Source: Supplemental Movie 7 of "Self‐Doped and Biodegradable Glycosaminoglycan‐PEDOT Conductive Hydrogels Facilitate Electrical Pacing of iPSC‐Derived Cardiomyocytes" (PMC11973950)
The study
The authors make injectable hydrogels from glycosaminoglycans carrying side chains of the conductive polymer PEDOT, and test their electrical behaviour with cardiomyocytes derived from human induced pluripotent stem cells (iPSCs).

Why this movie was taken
It is one of a set filmed on different gels, with and without electrical stimulation. By its number, this is the HepK gel (heparin without PEDOT, the nonconductive control), stimulated at 1 Hz with 20 ms pulses at 6 V. The file order does not confirm the number, and the frames carry no labels. Cardiomyocytes from the WTC-11 GCaMP line were seeded as a layer on the gel; green is the calcium reporter, brighter when calcium rises. In the vertical configuration, one platinum electrode is inside the gel and the other is in the liquid above the cells. Single-channel widefield fluorescence, in Tyrode buffer at 37 °C. The methods give 60 s recordings; frame interval and scale are not given.

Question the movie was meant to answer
How does calcium in the cardiomyocytes change over time during 1 Hz stimulation, and does it do so alike across the field?

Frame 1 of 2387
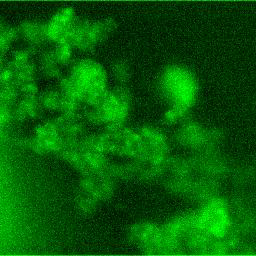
The cells here are human iPSC-derived cardiomyocytes on a soft glycosaminoglycan gel, probably the heparin control without PEDOT. In such cells an action potential opens L-type calcium channels, the entering calcium triggers more release from the sarcoplasmic reticulum through ryanodine receptors, and SERCA and the sodium-calcium exchanger then clear it. GCaMP in the cytosol brightens and dims with each cycle, lagging the calcium somewhat. Gap junctions can pass excitation between touching cells, and iPSC-derived cardiomyocytes often also fire spontaneously. The pulses between the electrode in the gel and the one in the bath therefore test whether each cell is depolarised to threshold once per second, and whether neighbours follow together or keep their own rhythm.

At this moment the cardiomyocytes form a patchy network of rounded clumps rather than a continuous sheet, with cell-poor gaps between them and one bright clump standing nearly apart. Such gaps could limit conduction, though dim or out-of-focus cells may still bridge them. The clumps differ in brightness, but that need not mean different calcium: thickness, reporter level and focus also contribute, and the diffuse glow at one edge is probably out-of-focus fluorescence. One frame cannot tell whether any cell is at rest or mid-transient.

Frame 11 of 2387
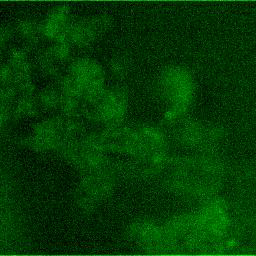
The cardiomyocytes are bringing their cytosolic calcium back down, so the first frame caught them during a transient rather than at rest. GCaMP dims in nearly every clump at once, steeply at first and then more slowly, and by the end of the interval most of the transient is gone although the decline has not finished. That is expected when SERCA and the sodium-calcium exchanger clear calcium and their drive weakens as it falls. If the 2387 frames span 60 s, this took about a quarter of a second, plausible for a single beat. The cell-poor background does not darken in step, which argues against a lamp change.

The nearly separate clump falls with the rest, so it was excited at about the same time, either by the pulse directly or through unseen bridging cells. The edge glow fades too, so it is probably blur from active cells. The clumps also shift slightly together, probably as the beating tissue relaxes on the soft gel. Whether this beat was paced or spontaneous needs the timing of the next ones.

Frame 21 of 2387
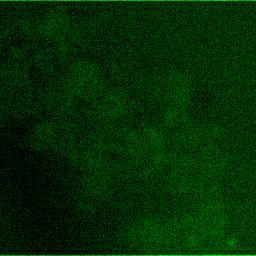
The cardiomyocytes are nearing diastole: GCaMP keeps dimming in all the clumps until most barely stand out from the background, fastest early in this interval and more slowly toward its end. SERCA and the sodium-calcium exchanger have probably removed nearly all of the calcium released in this beat. If the recording lasts 60 s, the decline has taken about half a second so far, short enough to fit within a 1 s pacing cycle.

The nearly separate clump fades along with the network, so clearance looks broadly similar across the field. The large lower clump keeps somewhat more glow, but it loses the same fraction of its signal at the same pace as the network, so thickness, blur or more reporter explains this better than slower clearance. A small spot at its edge fades much less, perhaps a damaged cell with high calcium or autofluorescent material. No new rise appears, so the beat's trigger remains unknown.

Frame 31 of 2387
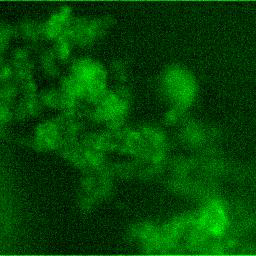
The cardiomyocytes fire a new beat. They stay near diastolic calcium for most of this interval, then GCaMP brightens sharply in all the main clumps within its last three frames, about 75 ms if the recording spans 60 s. An upstroke so much faster than the preceding decay fits L-type calcium entry triggering ryanodine-receptor release, which outpaces SERCA and the sodium-calcium exchanger.

The nearly separate clump rises with the network, so both were excited close together. That could mean one pulse reached them all, or that a spontaneous beat spread through gap junctions; known conduction speeds could cross a small field within this window. On the same timing, at least 0.7 s separates this upstroke from the previous one, which allows 1 Hz capture but does not prove it.

The small spot by the lower clump does not brighten, favouring a non-cycling damaged cell or autofluorescent material. The edge glow is only beginning to return, behind the network; its taking part at all supports out-of-focus active cells.

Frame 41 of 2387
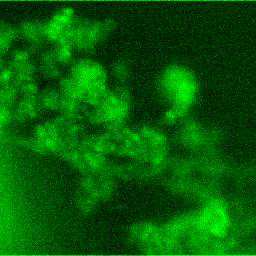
The cardiomyocytes complete their calcium upstroke and begin to recover. GCaMP is near its brightest about five frames into this interval, then dims modestly in the network and the nearly separate clump. Release through ryanodine receptors therefore probably dominates first, before SERCA and the sodium-calcium exchanger gain the upper hand, though reporter lag blurs the turning point. On the assumed 60 s timing, at least about 0.9 s separates this peak from the previous one, still compatible with 1 Hz pacing.

The cells behind the edge glow do not quite match. At the start their signal is still weak while the network is well up; it then rises strongly and holds slightly better as the network begins to fade. The offset is only about one to one and a half frames, or 25–40 ms, against the large network clump, and smaller against other parts of the network. They may fire slightly later, by conduction, or cycle calcium more slowly. The haze filling the adjacent gap is probably their blur.

The clumps also shift slightly and deform as calcium peaks, consistent with calcium binding troponin and driving contraction against the soft gel.

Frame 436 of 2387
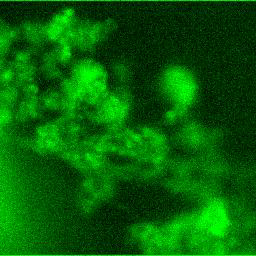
The cardiomyocytes are still beating about ten cycles later, with little sign of fatigue or calcium build-up. GCaMP again falls to near background before each upstroke, so SERCA and the sodium-calcium exchanger keep pace, and the peaks look about as bright as before. Every beat since the last one described follows its predecessor by 40 frames, 1 s on the assumed 60 s timing, with no skipped or extra beat. That regularity supports 1 Hz capture, probably through ionic current in the nonconductive gel. The unstimulated recording of the same gel and electrode arrangement strengthens this: its cells beat only about every 150 frames, and irregularly. Without a pulse marker, capture still cannot be matched pulse by pulse.

The network and nearly separate clump rise and clear within about a frame of each other. The cells behind the edge glow again lag, staying dim while the network is well up, then brightening. They lose their signal only slightly after the network does, and look dark afterwards because little light reaches that edge at rest, so later firing seems likelier than slower clearance. The small spot still persists through diastole.

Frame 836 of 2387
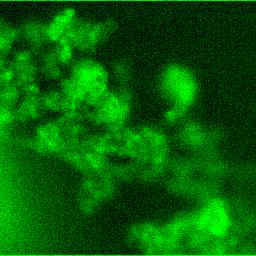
The cardiomyocytes keep the same rhythm and a similar calcium swing ten cycles on. Another GCaMP peak arrives about 400 frames after the last, with an unbroken run of 40-frame beats between. Peaks remain about as bright and diastole as dark, suggesting that SERCA and the sodium-calcium exchanger still balance each beat's calcium load. Spontaneous iPSC-derived cardiomyocytes often drift in rate, so this steadiness strengthens the case for 1 Hz capture.

The nearly separate clump is not quite in step: it is dimmer than the large network clump on the upstroke, matches it near the peak, then stays brighter in early decay, trailing by about half a frame on the way up and just over one on the way down. Other parts of the network also rise later than that clump, so it leads as much as the separate one trails. Slight conduction delay or slower calcium handling could explain this. The cells behind the edge glow again rise about one frame late yet fall to half at nearly the same time as the large clump, so their transient may be slightly shorter, though blur and beat motion limit that reading.

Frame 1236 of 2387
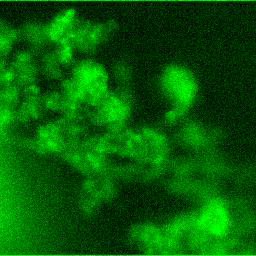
The cardiomyocytes hold a stable state halfway through the recording. GCaMP peaks are about as bright as ten cycles earlier and still fall nearly to background, so SERCA and the sodium-calcium exchanger continue to clear each beat's load, with no sign of calcium build-up, fatigue or marked reporter bleaching. About thirty beats in a row have now come 40 frames apart, near 1 s on the assumed timing, with scatter well under one frame and none skipped or added. Such low drift further favours 1 Hz capture, though without a pulse marker it is not proof.

The regional offsets also persist. The nearly separate clump again trails the large network clump slightly on the upstroke and stays brighter in decay, and its narrow tail, reaching toward the network, cycles with it; this could be part of a bridge, but no continuous contact is visible. The cells behind the edge glow again rise about one frame late but fall to half together with the large clump. All regions keep the same beat, so these offsets suggest differences in coupling or calcium handling rather than independent rhythms.

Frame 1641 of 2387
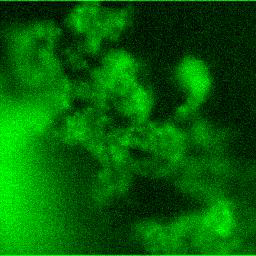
The cardiomyocytes keep their beat while the tissue beneath that rhythm changes shape. The change starts abruptly around frame 1320, about 33 s in, just after a calcium peak: the network jerks away from the edge-glow side and only partly recoils. It moves again with each of the next beats, by similar or larger steps for two and smaller ones after, then creeps. By the end of the interval the network has moved about a tenth of the field's width, far more than beat motion, the nearly separate clump about 6% and the large lower clump about 2%, narrowing some gaps. That gradient argues against stage drift alone. The stepping in time with calcium peaks suggests that contraction drives the slip, perhaps after an attachment or the soft gel gave way, though neither is visible.

GCaMP keeps its 40-frame beat through the slip and falls nearly to background, with peaks as bright when the moving clumps are followed, so excitation and clearance survive the deformation. The nearly separate clump still lags and decays later.

The edge-glow cells now fill more of the field, so their greater signal need not mean more calcium. They still rise late, by about one and a half frames, and now also fall later than the network, so their transient no longer looks shorter; the earlier impression may have reflected blur.

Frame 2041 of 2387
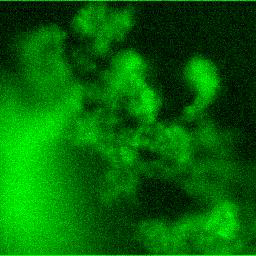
The cardiomyocytes keep their rhythm through the continued slow movement of the tissue. GCaMP peaks again on the 40-frame beat, about as brightly as before and with similarly dark diastole, so excitation and calcium clearance show no clear decline. The unbroken run now spans 2000 frames, which a drifting intrinsic pacemaker would be unlikely to produce and which further favours 1 Hz capture.

The clumps have shifted further from the edge-glow side. Those nearest it moved most, about 5% of the field's width, the network and nearly separate clump about 3%, and the lower clump little more than 1%. A shared drift may contribute, but such unequal movement still points to deformation of the gel or cell layer. The tissue returns to nearly the same position after each beat and advances a little from beat to beat, so this is gradual creep, not ordinary contraction or another abrupt slip.

The edge-glow cells still rise late and now clear almost two frames later than the network. The nearly separate clump still clears later too, so these timing differences survive the displacement.

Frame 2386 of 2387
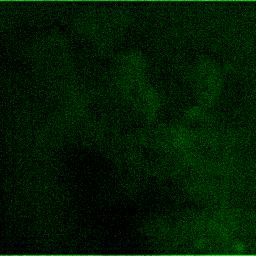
The cardiomyocytes end the recording as they began, completing a full calcium cycle and resting in diastole just before the next beat would be due. GCaMP rises from near background to its peak within about ten frames, returns nearly to background over the next twenty, and stays low for the last ten. Fast release followed by slower removal through SERCA and the sodium-calcium exchanger therefore remains intact, with bright peaks and no visible build-up.

This beat completes nearly 60 cycles, all 40 frames apart with none skipped or added. Together with the slow, irregular beating of the unstimulated recording on this gel, that makes 1 Hz capture much likelier than an intrinsic pacemaker that happens to match it. If this is the heparin control, PEDOT was not needed for such regular beating.

The whole field cycles together, but not identically: the edge-glow cells still rise about one and a half frames later and clear about two frames later. The clumps have crept further at about the same pace, again most on the edge-glow side and only about half as far in the lower clump as in the network, so the layer is still deforming and not merely drifting as a whole.

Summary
The human iPSC-derived cardiomyocytes probably beat by the usual route: depolarisation admits calcium through L-type channels, ryanodine receptors release more, and SERCA and the sodium-calcium exchanger remove it; in human cardiomyocytes SERCA takes about three quarters (PMC7434870). GCaMP shows the resulting cycle, a rise of up to 10 frames, a fall over roughly 20 and a quiet diastole of about 10. All 59 upstrokes in the recording come 40 frames apart, with scatter well under one frame and no skipped or extra beat. If the recording lasts 60 s, that is one beat per second. Peaks in the main clumps stay nearly as bright to the end when the moving tissue is followed, and diastole stays dark, so there is no clear fatigue or calcium build-up.

The tissue itself moves. Around frame 1320, about 33 s, just after a calcium peak, the clumps slip away from the edge-glow side. They advance in steps with the next few beats, then creep until the end.

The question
Calcium rises and falls once per second on the assumed timing, regularly throughout, and all visible clumps take part. The field is not exactly alike: the large network clump leads, the nearly separate clump and other network parts follow by about half a frame, and the edge cells by 1–1.5 frames, about 25–40 ms.

The movie answers most of the question. Frames 1–41 show a cycle and the full run shows the steady rate. The unstimulated movie of the same gel and arrangement beats only every 141–176 frames, and unstimulated cells in the horizontal arrangement fire irregular pairs about 200 frames apart. Stimulated HepK cells in the horizontal arrangement also beat every 40 frames. One-hertz capture is therefore strongly supported, though without a pulse marker it is not shown pulse by pulse, and the unstimulated movie shows a different field. The gel's identity rests on the movie number. The HepK-PEDOT gel in the vertical arrangement also beats regularly at 4 V, with the same number of beats per recording, so regular beating alone does not separate the gels; the lowest capturing voltage might.

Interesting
First, the edge cells repeatedly rise after the network. This could mean conduction from earlier-firing cells, or direct pacing with slower local activation. At about 6 cm/s, measured in rings of such cells (PMC7070090), conduction would cover over a millimetre in this lag. I am fairly confident of the lag but not of its cause, because those cells are out of focus. Faster voltage imaging in focus, with the pulse recorded and a gap-junction blocker added, would separate these.

Second, the tissue slips without any break in rhythm. Its steps fall near calcium peaks and movement is unequal across the field, which favours contraction pulling on a failing attachment or yielding gel over stage drift; an outside disturbance could still have started it. Beads in the gel, with and without a contraction inhibitor such as blebbistatin, would test this.

Third, a small spot beside the lower clump stays lit through diastole and does not cycle. It could be a damaged, calcium-loaded cell or autofluorescent material; confidence is low. A dead-cell dye and a second excitation wavelength would help.

